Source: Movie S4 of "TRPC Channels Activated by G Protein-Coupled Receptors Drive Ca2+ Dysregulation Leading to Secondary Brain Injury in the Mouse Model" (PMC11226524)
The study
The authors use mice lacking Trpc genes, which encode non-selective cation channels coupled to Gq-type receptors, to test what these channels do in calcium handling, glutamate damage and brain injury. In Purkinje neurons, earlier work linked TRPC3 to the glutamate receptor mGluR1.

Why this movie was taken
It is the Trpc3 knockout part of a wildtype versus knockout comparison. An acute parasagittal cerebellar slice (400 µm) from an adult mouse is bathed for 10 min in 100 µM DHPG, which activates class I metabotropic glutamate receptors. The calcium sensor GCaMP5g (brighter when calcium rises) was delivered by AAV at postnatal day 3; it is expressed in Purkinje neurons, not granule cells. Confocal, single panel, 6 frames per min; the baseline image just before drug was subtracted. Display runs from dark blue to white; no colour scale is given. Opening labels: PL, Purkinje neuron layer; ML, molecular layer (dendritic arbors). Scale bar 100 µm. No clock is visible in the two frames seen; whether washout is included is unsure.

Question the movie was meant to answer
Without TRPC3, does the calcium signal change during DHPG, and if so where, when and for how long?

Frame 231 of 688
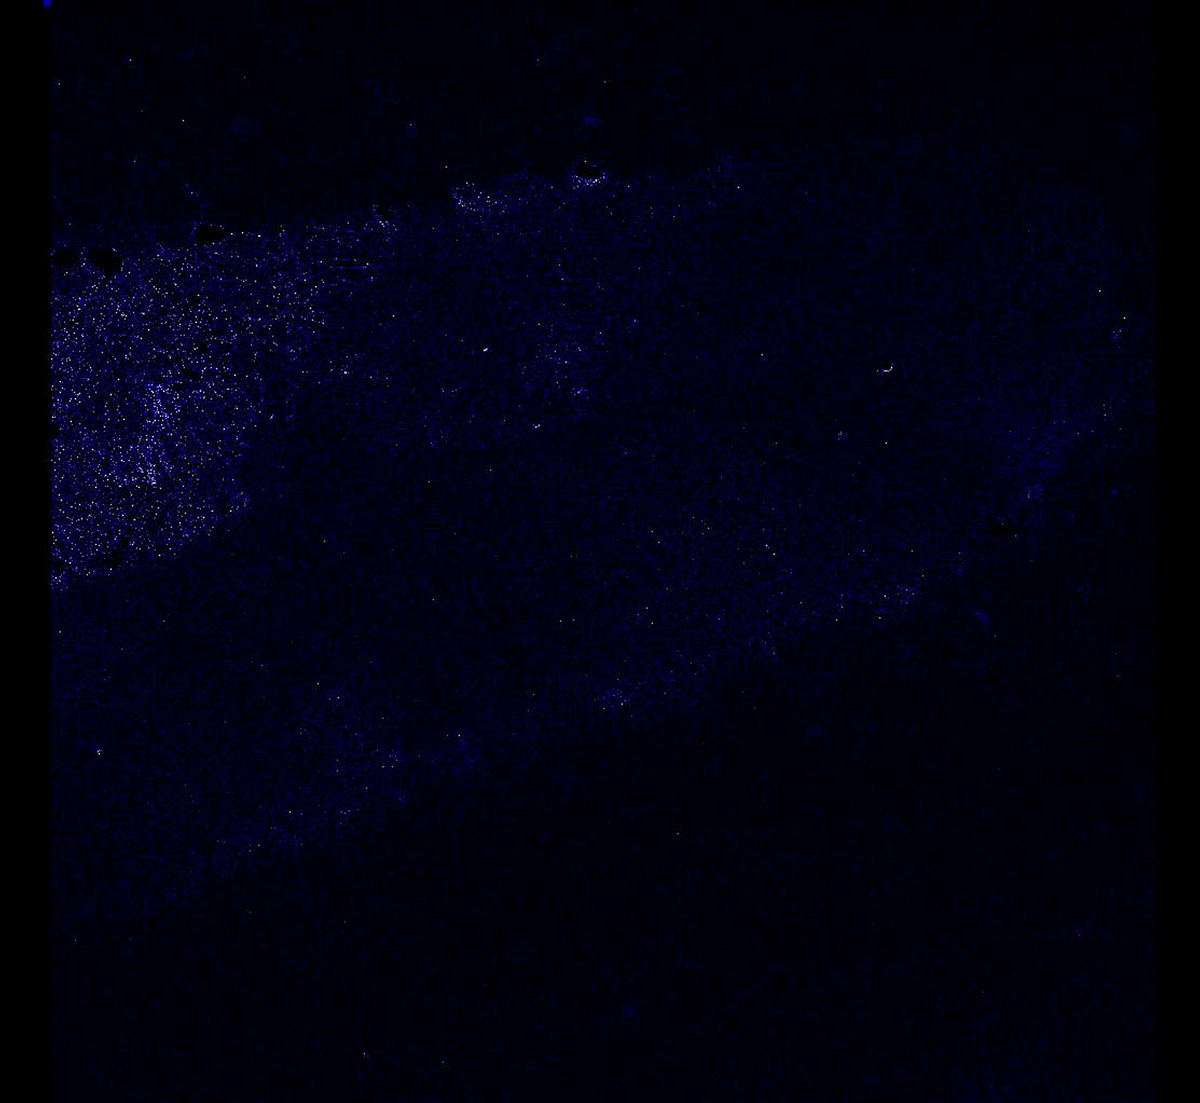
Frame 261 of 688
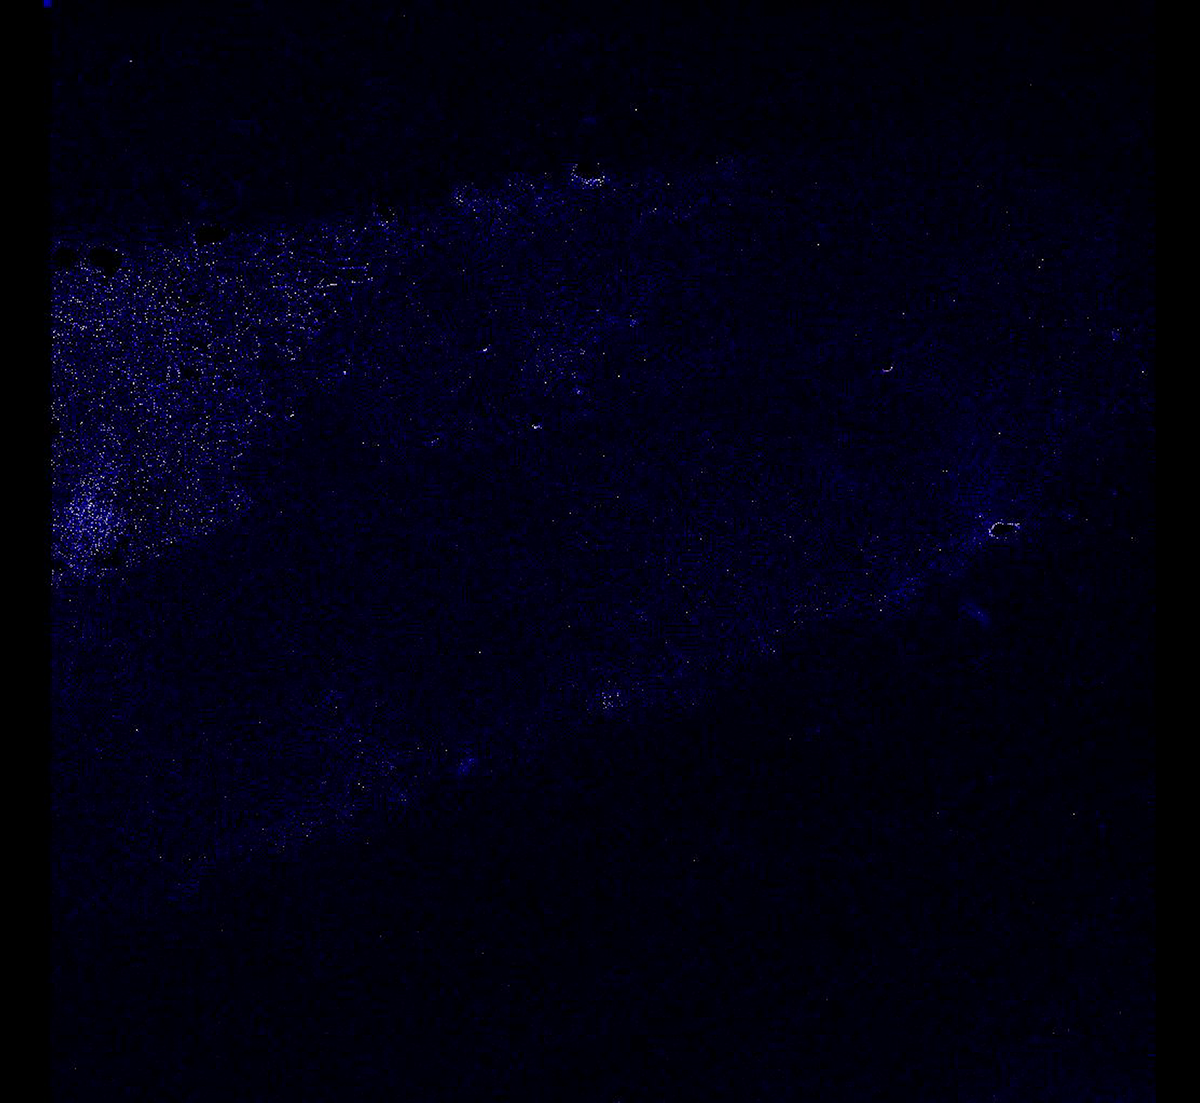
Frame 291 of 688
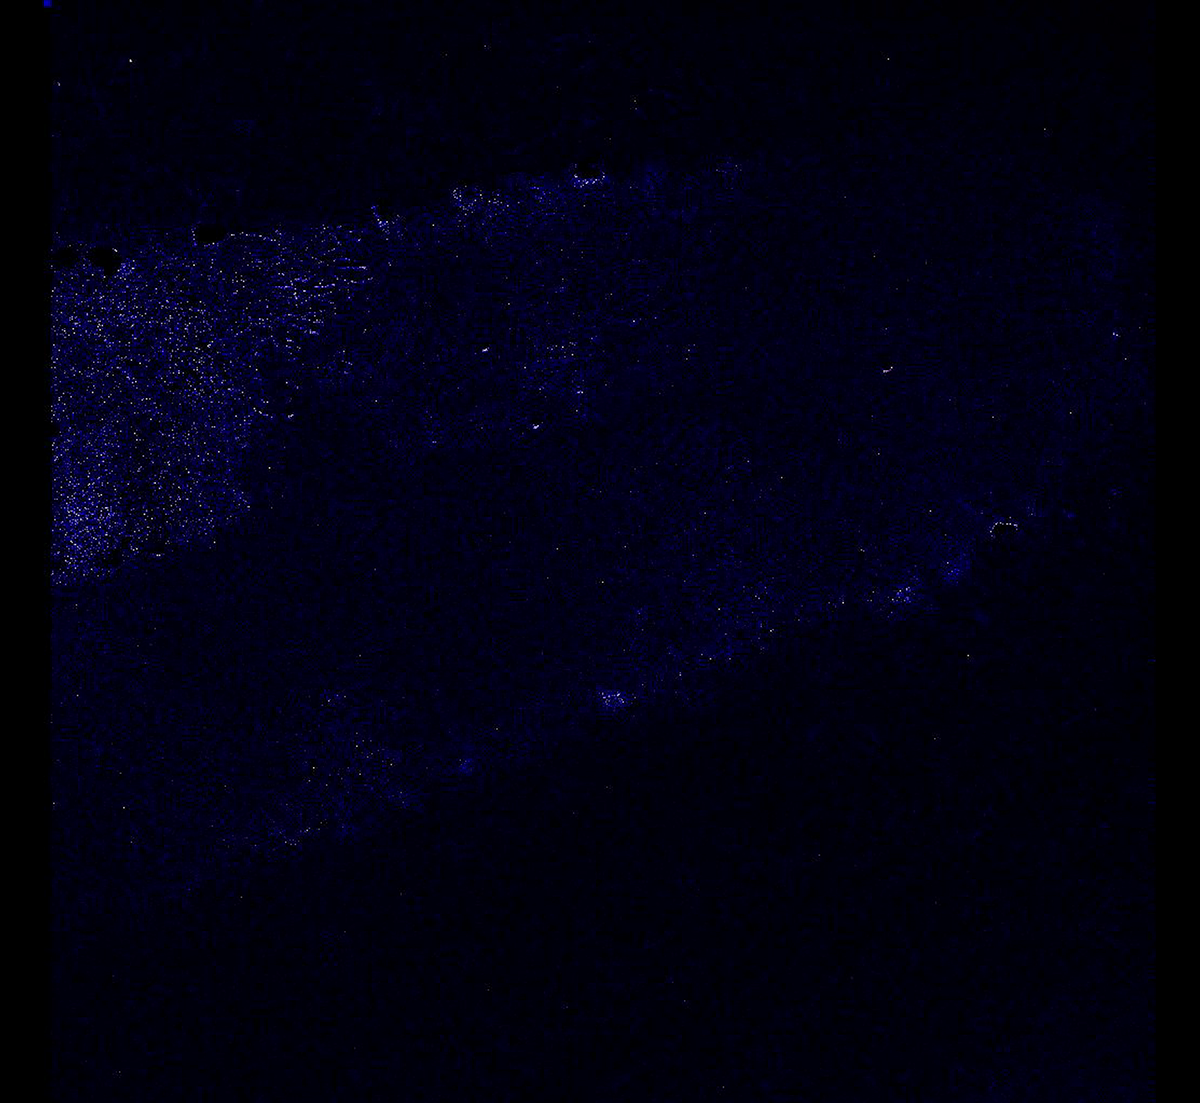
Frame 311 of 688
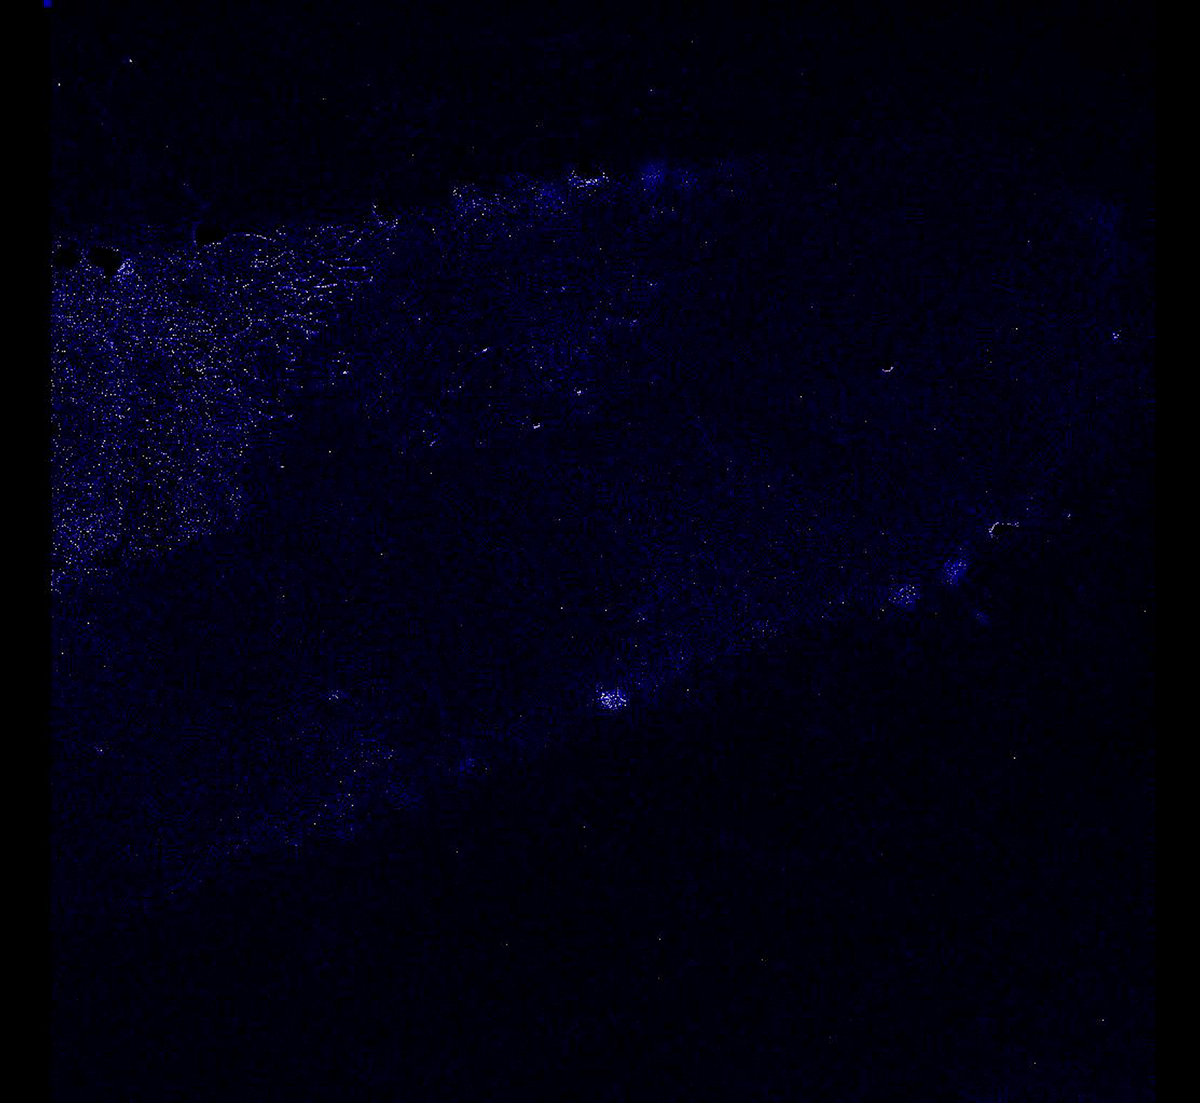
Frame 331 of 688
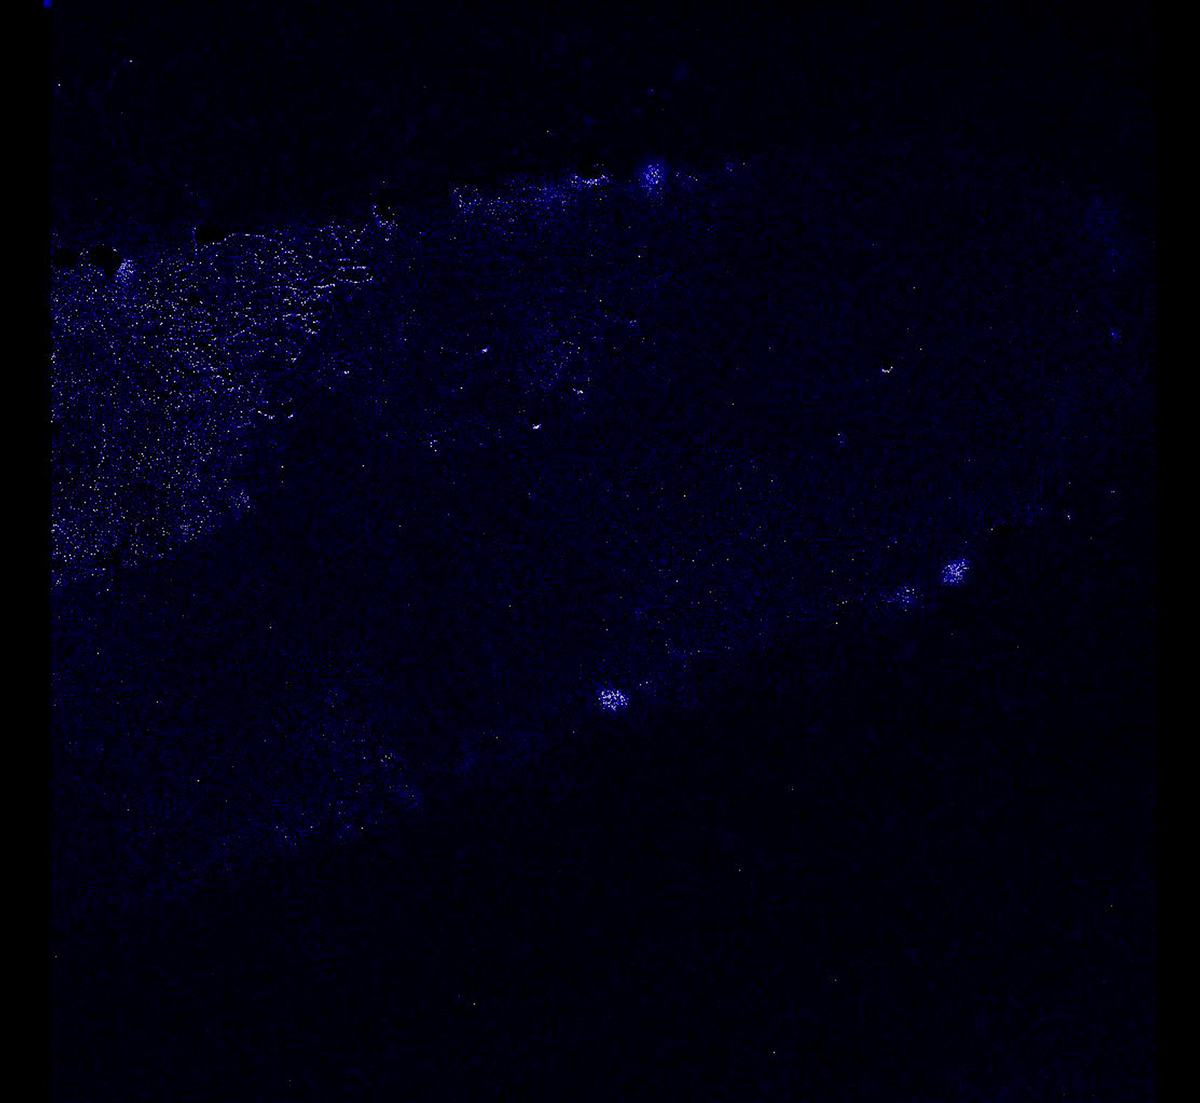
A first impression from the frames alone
Two distant dendritic-zone events start in the same acquisition and both migrate slowly away from the bend side. Seen: at frame 231 a narrow radial strip in the cluster and a dim wedge near the bend of the opposite row appear together, after about 2.3 min of quiet. The cluster signal then relocates to a broad distal patch (frames 261-273) and fades. The dim wedge moves along its row, away from the bend. Both shifts are of order 1-3 µm per second and in roughly the same direction. Inference: a single drug front at that speed would need minutes to cross the hundreds of µm between the sites, so simultaneous starts argue against one slow front. Slow, diffuse molecular-layer patches lasting tens of seconds also resemble known ATP-linked Bergmann glial waves, if the AAV reached glia. A diffusible signal or IP3-driven release passing between overlapping Purkinje trees is the other option. The notes treated the sites mostly separately and did not consider glia.

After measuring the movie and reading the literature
Faint dendrite signals shift along a Purkinje row
In one brain slice lacking the TRPC3 channel, a drug made a faint calcium signal appear in one patch of the dendrite zone and then in its neighbour over about 40 seconds, and a second event elsewhere that seemed to start together is probably unrelated.

What could not be tested comes first: there are no blockers, markers, dye, raw images or second slice here. Cause and mechanism stay open, and everything below concerns one knockout slice.

The movie shows a Trpc3 knockout slice in DHPG, which should still drive store release through mGluR1 but cannot open TRPC3. The first reader saw two distant dendritic events start together and migrate the same way.

The dim wedge near the bend is real. Its upper part rises at frame 231 and its lower part peaks about 30 s later, while control tissue stays flat. Its centroid shifts about 65 µm in 40 s away from the bend. Two static patches describe most of the signal, so the safe count is one event in two arbor-sized patches. Farther along the row, fainter activity is not in strict order: 203 µm is active while the main peak is at 97 µm, and later peak times reverse.

The bright cluster event is also real, but its brightest point jumps outward, back and outward again, and its edge may start one acquisition earlier. With images every 10 s, the shared start is a single loose coincidence.

The glutamate movie S2 is the same slice. Its wedges visibly join single Purkinje somata, and the row event again moves away from the bend at about 1.8-2.8 µm/s. Against a simple wave, tissue at 331-407 and 531-593 µm lights early and a longer fit fails. The cluster runs the opposite way from DHPG, so the two sites are best treated as separate.

Cell type is likely Purkinje: in S4 a soma follows the lower patch (r = 0.93) but the upper patch less well (r = 0.62). The vector's promoter is not neuron-specific, so glia are not excluded.

Drug arrival and fixed cell latencies are the leading ordinary explanations for the order, each about 0.35. Repetition within one slice does not separate them. The reader's simultaneous-start argument excludes only a single narrow front.

The paper describes the knockout response as largely somatic and from IP3-gated stores; its whole-field trace would average these patches away. What is left as new is small: local dendritic patches respond, and two neighbours do so in sequence. Ten searches found no match, though coverage was limited. The nearest glial wave with a speed that I opened is about ten times faster, in another layer.

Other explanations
What sets the order (none tested directly):
1. Slow drug arrival, broad or multi-sided front: about 0.35. For: same direction with two drugs in one slice; in S2 the upper row also spreads away from the bend; speed plausible for diffusion over hundreds of µm (inference). Against: S2 soma near 410 µm is on at about 50 s, before cells near 200 µm at about 95 s; cluster reverses. Different depths could explain both. The first reader's simultaneous-start argument does not exclude it.
2. Fixed latency differences between cells, chance order: about 0.35. For: only two clear patches in S4, out-of-order sites in both movies; repetition in the same slice is expected under this rival too.
3. Signal passing between overlapping trees or through glia: about 0.25. For: neighbouring patches in sequence. Against: the out-of-order sites.
Which cell carries it:
4. Bergmann glia: about 0.2. For: CAG promoter is not neuron-specific and the text documents absence of GCaMP only in granule cells; diffuse texture; no soma for the first patch. Against: soma co-activity for 1 of 2 patches, primary dendrites in S2. The 27-32 µm/s astrocyte wave in a check is another layer and stimulus, so weak evidence.
Artefact:
5. Drift, focus, display: below 0.05 for the wedge (local, reversible, absent in control ROI), about 0.1 for the cluster. Full-row fluctuations do occur in the upper row of S4.

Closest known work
Nearest opened: PMC11226524 (source; passages and Figs 1-2 opened). Same movie; gives KO residual as mainly somatic store release, and notes earlier work that store release persists in Trpc3 KO Purkinje cells (its ref 24, not opened). Left as new: only that local dendritic patches respond, and that two neighbours do so in sequence, in one slice.
PMC8448387 (passages opened): evoked waves recruiting astrocytes in developing cerebellar granular layer, 27-32 µm/s, 296-382 µm. Same: spread over hundreds of µm. Differs: layer, age, stimulus, about ten times faster.
PMC5675856 (passages opened): Bergmann glia calcium rises in ischaemia-like slices, images every 10 s; no propagation in passages returned.
PMC4476454 (opening passages only): gain-of-function TRPC3 in Purkinje cells; different effect.
PMC8706707, PMC4904196: search abstracts only; leads on radial-glia waves and AAV reaching Bergmann glia.

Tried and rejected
One phenomenon linking both sites: unsupported (1 pair, co-onset only to 10 s, cluster reverses in S2).
Smooth cluster migration: rejected.
A wave running 20-480 µm along the S4 row: not kept, because peak times reverse beyond about 140 µm.
One speed for S2 from 90-440 µm: failed, rho 0.29, slopes 0.7-7.3.
Upper row in S4: full-row stripes, nothing claimed.
WT S3 as negative control: too textured.
No valid significance test of cell order: correlated tiles, sites picked after viewing, too few patches.

